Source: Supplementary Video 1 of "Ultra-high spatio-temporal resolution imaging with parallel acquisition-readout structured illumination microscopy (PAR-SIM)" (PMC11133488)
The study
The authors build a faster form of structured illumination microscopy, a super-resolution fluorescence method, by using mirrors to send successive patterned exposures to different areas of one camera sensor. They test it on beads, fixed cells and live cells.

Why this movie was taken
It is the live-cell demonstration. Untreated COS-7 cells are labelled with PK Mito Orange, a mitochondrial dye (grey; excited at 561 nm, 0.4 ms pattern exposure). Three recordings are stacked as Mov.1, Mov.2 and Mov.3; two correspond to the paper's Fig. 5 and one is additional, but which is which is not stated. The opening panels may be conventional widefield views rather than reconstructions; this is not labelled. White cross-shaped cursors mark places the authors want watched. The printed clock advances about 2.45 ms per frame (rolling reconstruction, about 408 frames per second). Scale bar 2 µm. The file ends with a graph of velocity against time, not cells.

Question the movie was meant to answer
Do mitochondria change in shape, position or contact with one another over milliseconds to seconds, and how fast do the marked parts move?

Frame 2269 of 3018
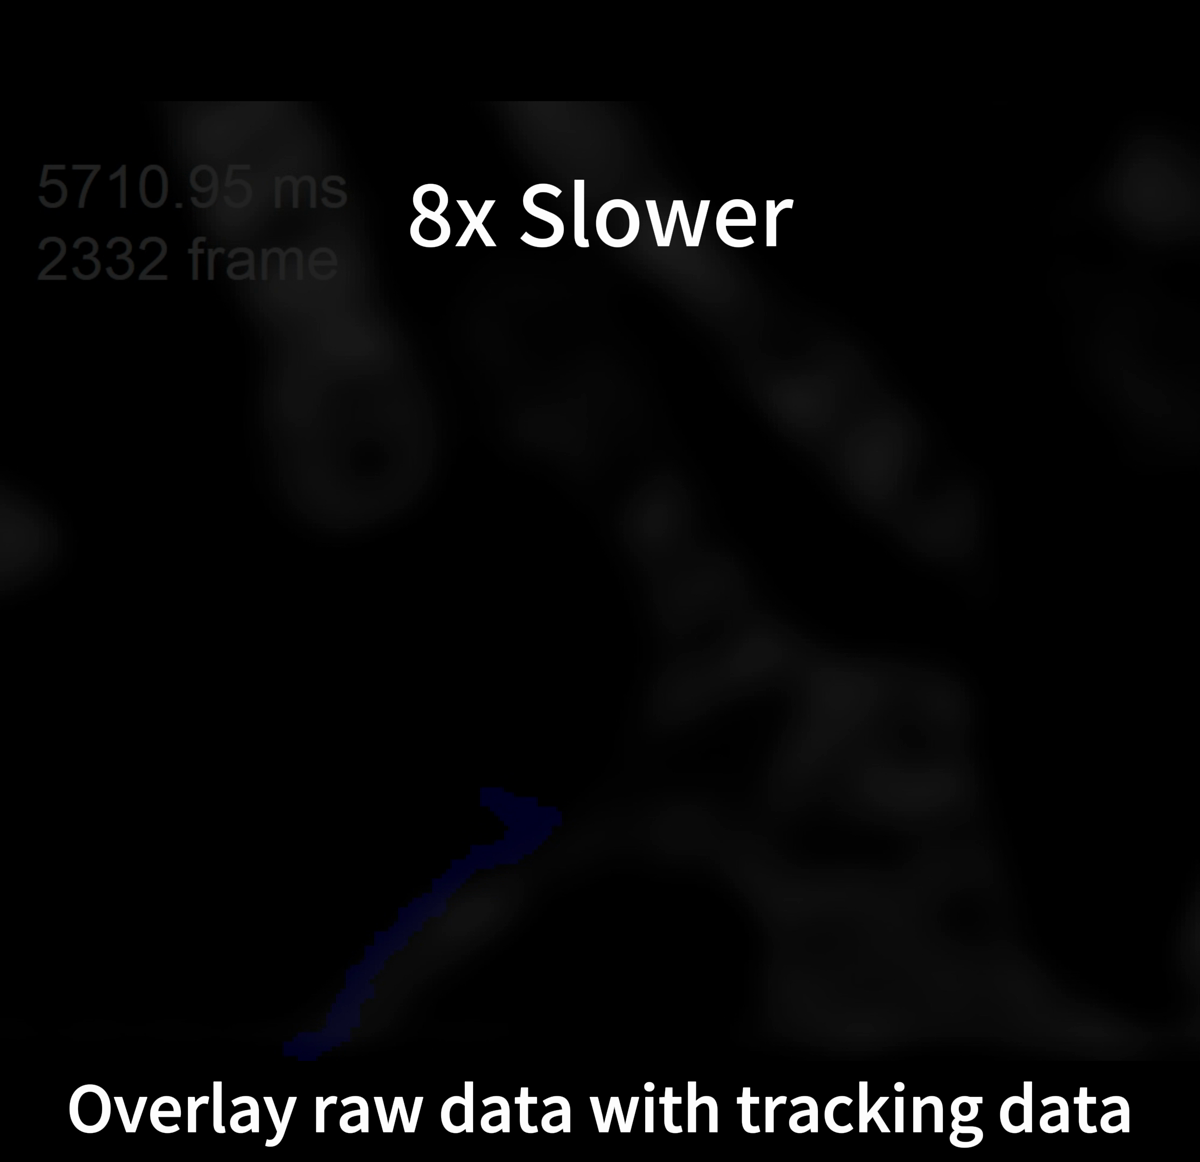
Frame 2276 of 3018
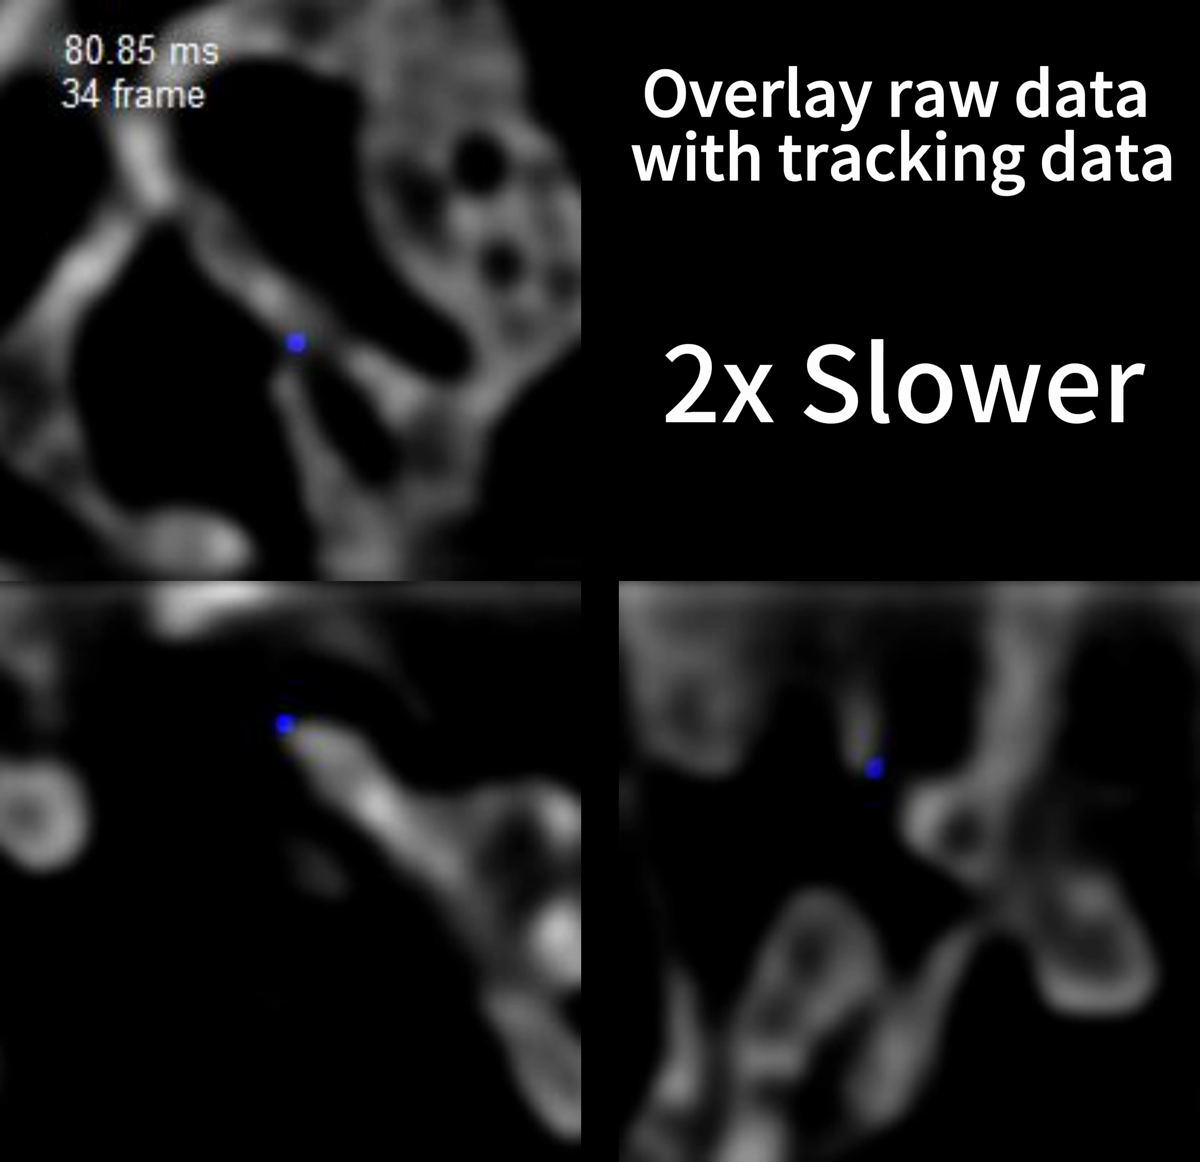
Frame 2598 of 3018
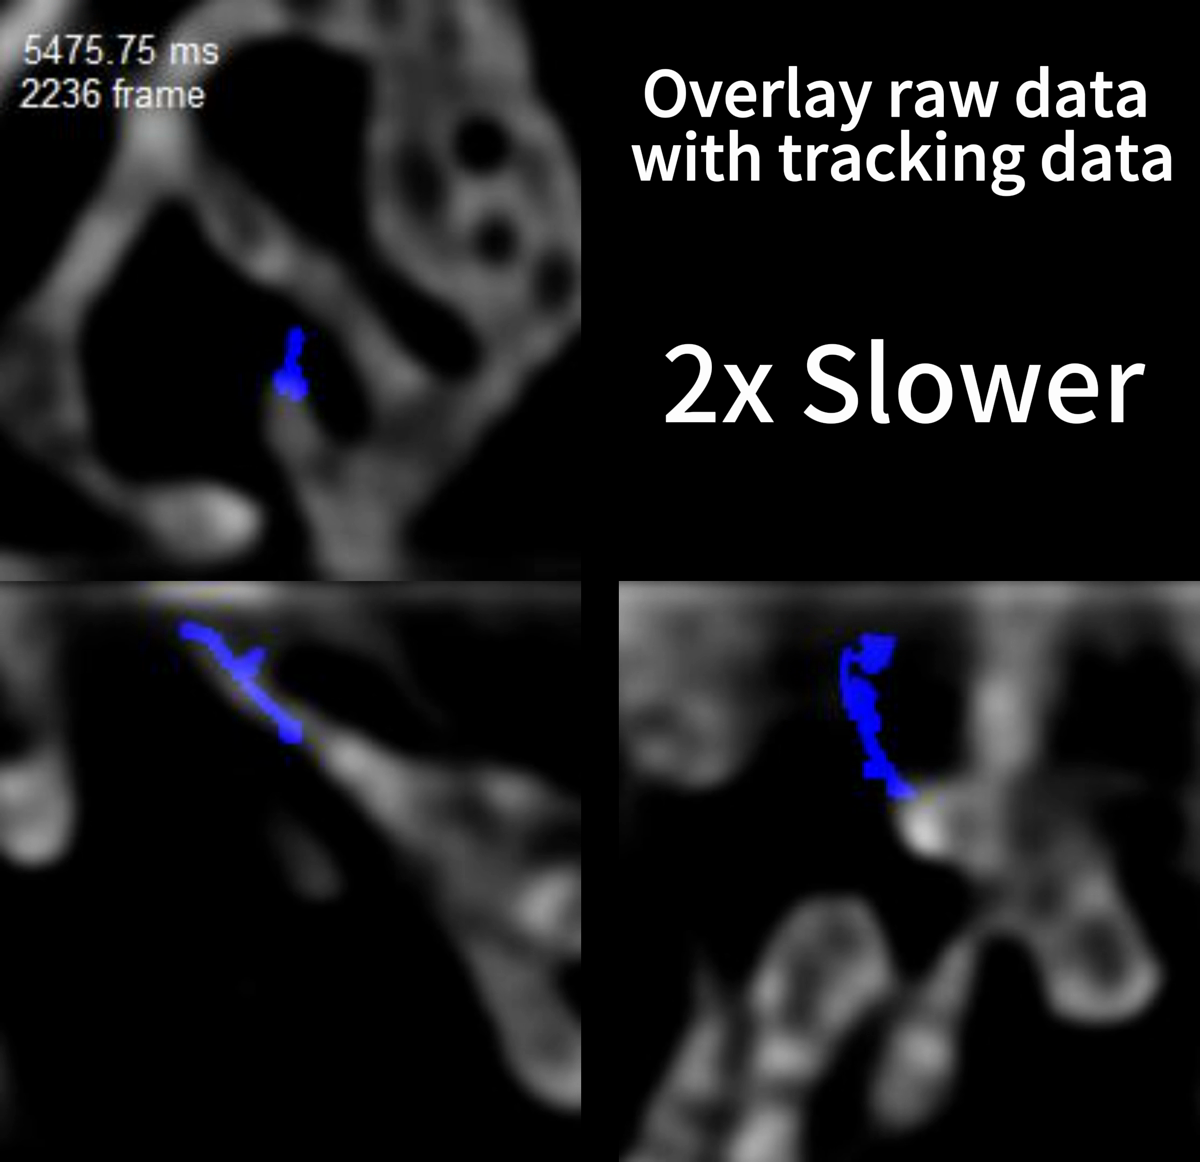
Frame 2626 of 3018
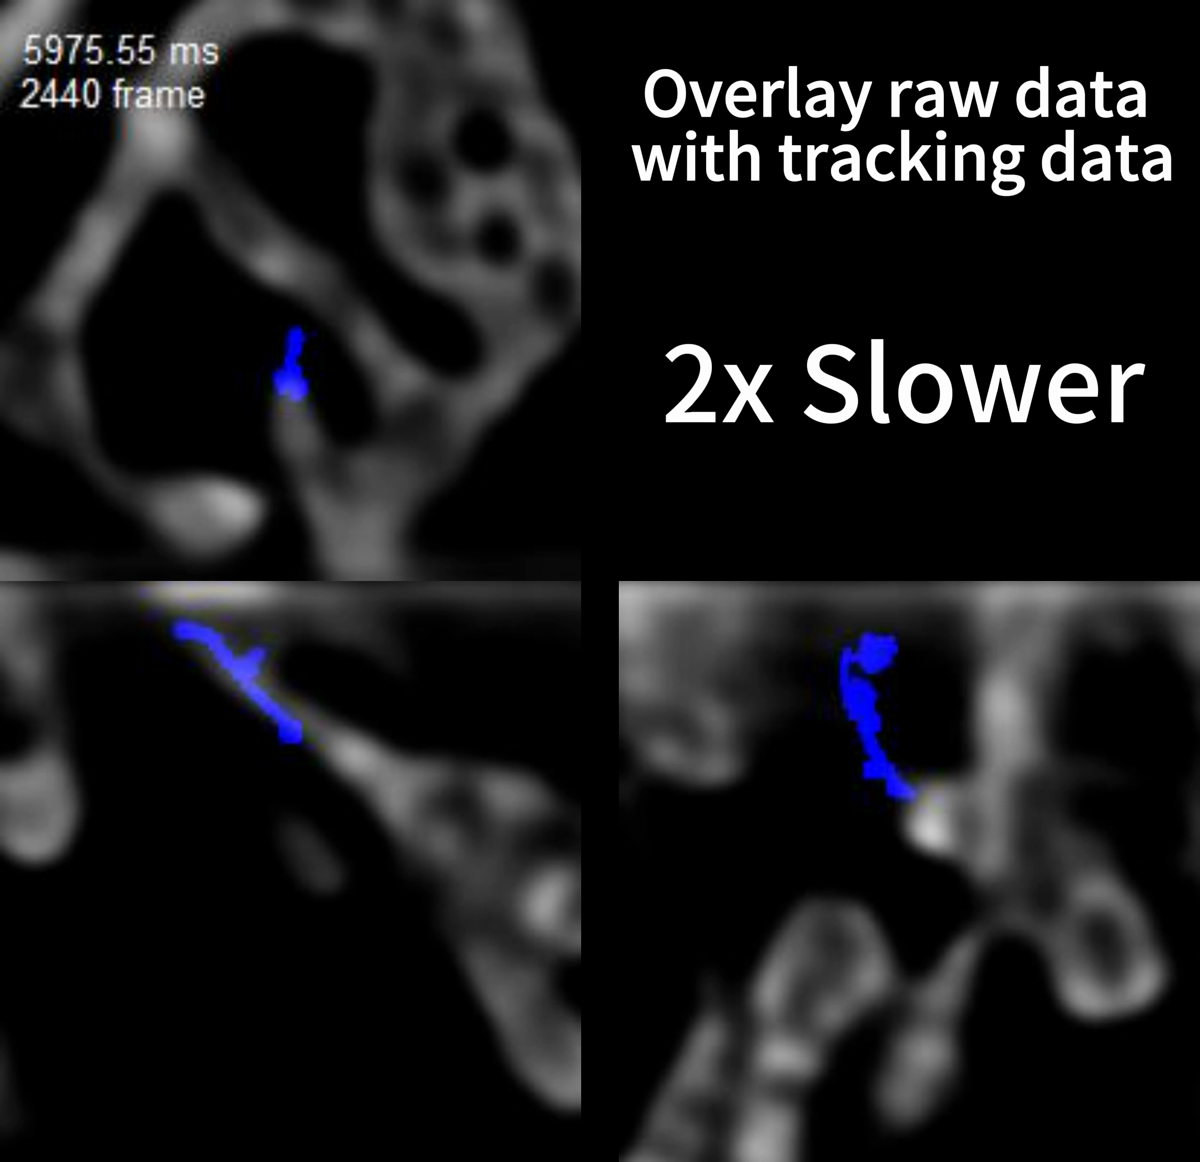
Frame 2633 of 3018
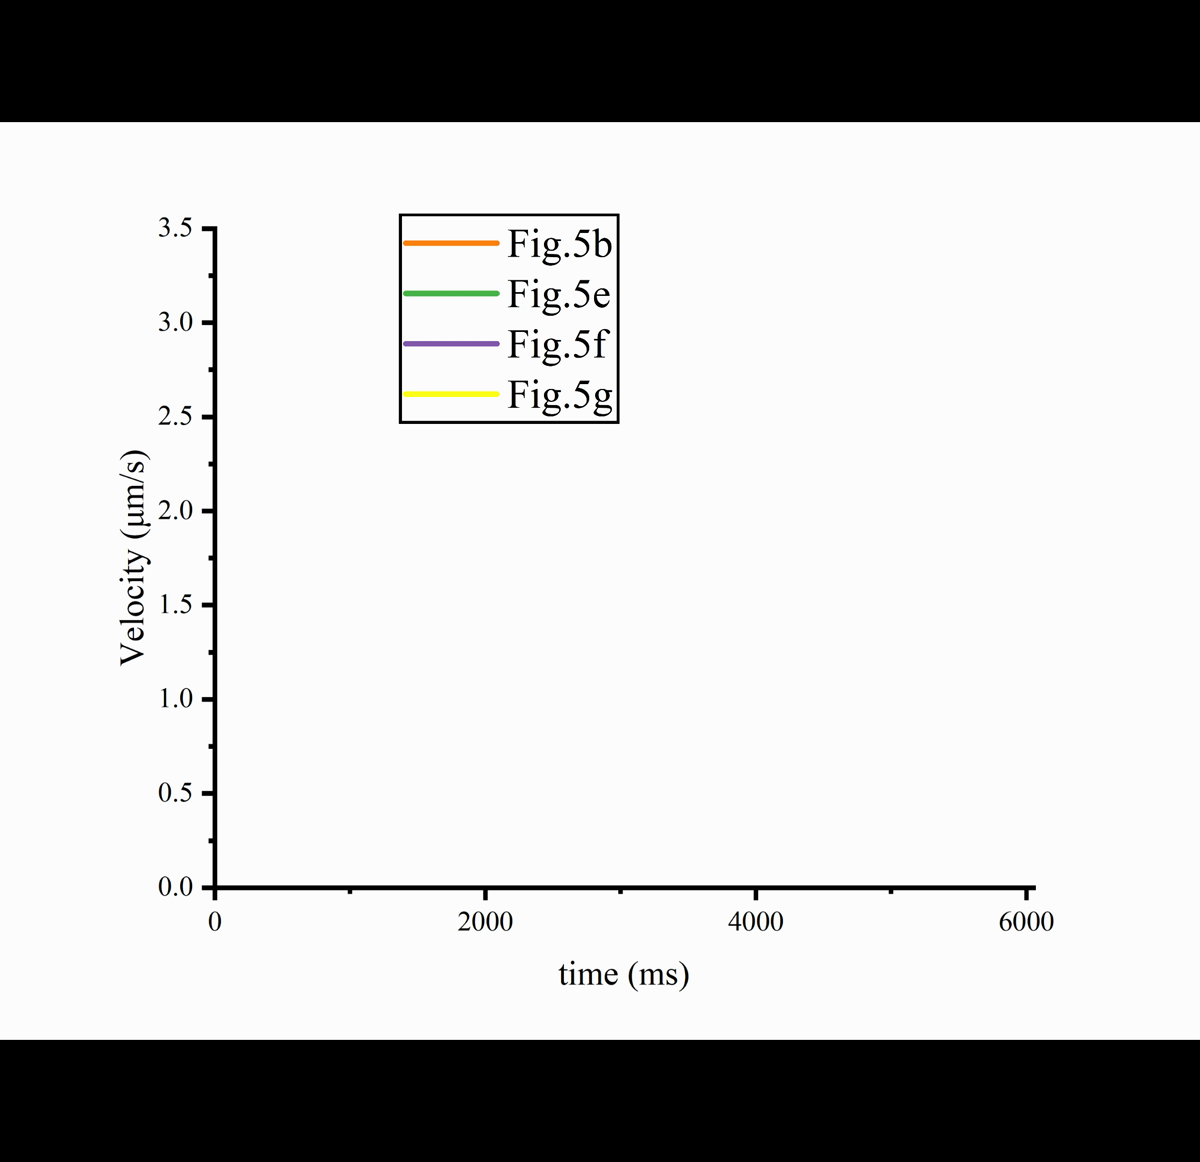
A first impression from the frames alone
A dim finger reaches a bright neighbour, touches briefly and snaps back. Seen: the finger lengthens toward the stub, faint signal spans the gap at about 1.4 to 1.6 s, and the finger then withdraws about 0.6 µm in roughly 0.4 s, leaving a rounded remnant. The recoil is several times faster than the approach. Finger and stub keep clearly different dye levels, with no visible equalisation. Inference: this looks like a failed docking or a tether released under membrane tension. Kiss-and-run fusion is known from other work, but usually lasts longer, and this dye cannot report matrix exchange.

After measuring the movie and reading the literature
Mitochondrial finger nears a neighbour, then quickly withdraws
In one event, a thin mitochondrial finger creeps up to a brighter neighbour, comes too close for the microscope to separate them clearly, and then withdraws about four times faster than it came; the authors already show and plot this in Fig. 5e and 5i, and why it withdraws is not known.

The missing tests come first. Contact, a tether, stored tension and a motor were none of them imaged, and the one test of elastic recoil that can be run here did not support it. This is one event in one recording.

What is seen is real. A dim finger lengthens towards a brighter, ring-ended neighbour at about 0.36 µm/s, meets it optically at about 1.4-1.6 s, and then withdraws 0.5 µm in 0.3 s and 0.6 µm in 0.5 s. The withdrawal runs at 1.5-1.8 µm/s, four to five times the approach. The finger thickens from 0.27 to 0.38 µm while its summed signal falls 10-17%, and the remnant then fades away, probably out of focus or out of the field. Drift of up to about 25 nm cannot explain this.

The withdrawal is nearly steady for 0.3 s and then slows abruptly. My first draft favoured an exponential, but that fit left out the onset. With it included, a two-speed line wins for three of three tip criteria to 2.35 s, but one of three to 2.65 s; a later-starting, longer window again favours an exponential for two of three. Points are too few to separate motor from passive shortening.

The bridge does not show joining. At its brightest the profile fits two bodies 0.05-0.10 µm apart better than a continuous one, whereas six of six continuous-tube controls fit best with no gap. Two of three separated controls gave a wide gap and the third was uninformative. A thin dim neck could give the same profile, and the blue trace overlies part of the zone. Unequal dye levels do not settle it, because this dye cannot report content exchange.

A second finger in the recording loses its bridge at nearly the same time yet moves only 0.1-0.15 µm by my edge measure, although the authors' trace shows 0.3-0.4 µm.

The paper already contains the event. Fig. 5e shows it at six times, 5i plots its forward and backward movement, 5m its velocity, and the text calls these processes extrusion and kiss-and-run. The nearest other paper opened reports that most COS-7 tubules are retrieved into their parent body, and rapid extension and retraction is established. What remains as new is small: the gap test and the shape of the curve.

I read this as ordinary tubulation and retrieval (about 0.7), cause undetermined. Tether release is possible (about 0.12) and true transient fusion unlikely (about 0.05). The authors' 2.45 ms data, about forty times denser than the frames here, could decide the shape of the curve.

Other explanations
1. Failed docking or tether released under tension (first reader). For: withdrawal begins as the bridge is lost. Against: no instantaneous fastest speed followed by smooth decay; profile fits two bodies 0.05-0.10 µm apart better than a continuous one; the other finger barely moved by my measure. About 0.12.
2. True kiss-and-run fusion (authors' label). For: bridge for 0.2-0.4 s; a thin dim neck could also give the 1.48 s profile. Against: no dye equalisation seen, though this dye cannot report content exchange. About 0.05.
3. Crossing above or below, or axial movement making much of the apparent shortening. For: dim finger that fades out after 2.2 s; summed signal already falls 10-17% in the fast phase. Against: clear in-plane tip movement with rounding. About 0.1; depth was not imaged.
4. Drift or display artefact. Field drift over 0.6-2.6 s is up to about 25 nm in each axis, cursor-free, against 0.6 µm; the stub's brightness fluctuates but does not fade. About 0.03.

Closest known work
PMC11133488 (source, opened): the same event, labelled kiss-and-run, tracked and plotted. Left as new: only the gap test and the description of the withdrawal curve.
PMC10998583 (nearest other paper, passages opened): COS-7 tubules are retrieved into the body or detach (19.5%); tension discussed. Same class; no sub-second withdrawal after meeting a neighbour in the passages read.
PMC7478960 (passages opened): KIF5B-driven rapid extension and retraction of tubules.
PMC10215794 (review, passages opened): rapid extension and retraction; kissing junctions.
PMC3359327 (passages opened): fusion then fission over 15-60 s; slower, true fusion.
PMC9626967 (passages opened): summarises Liu 2009, which could not be opened.

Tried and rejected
My first-draft claim that the withdrawal is an exponential relaxation: withdrawn, because it depended on starting the fit after the onset. My first drift figure of 10-15 nm: too low; it is up to about 25 nm. Earlier two-body model (rms 5.6-16): had no positive control, so repeated with continuous-tube and separated controls. Wide-field focus check: too hazy. Full-field SIM to avoid the blue trace: cursor covers the contact zone. Tip tracking after about 3 s: the finger has faded and the tracker jumps. Whole-panel scale match: poor (0.50), redone at 0.993. Searches for a published withdrawal curve: none found among titles and openings.

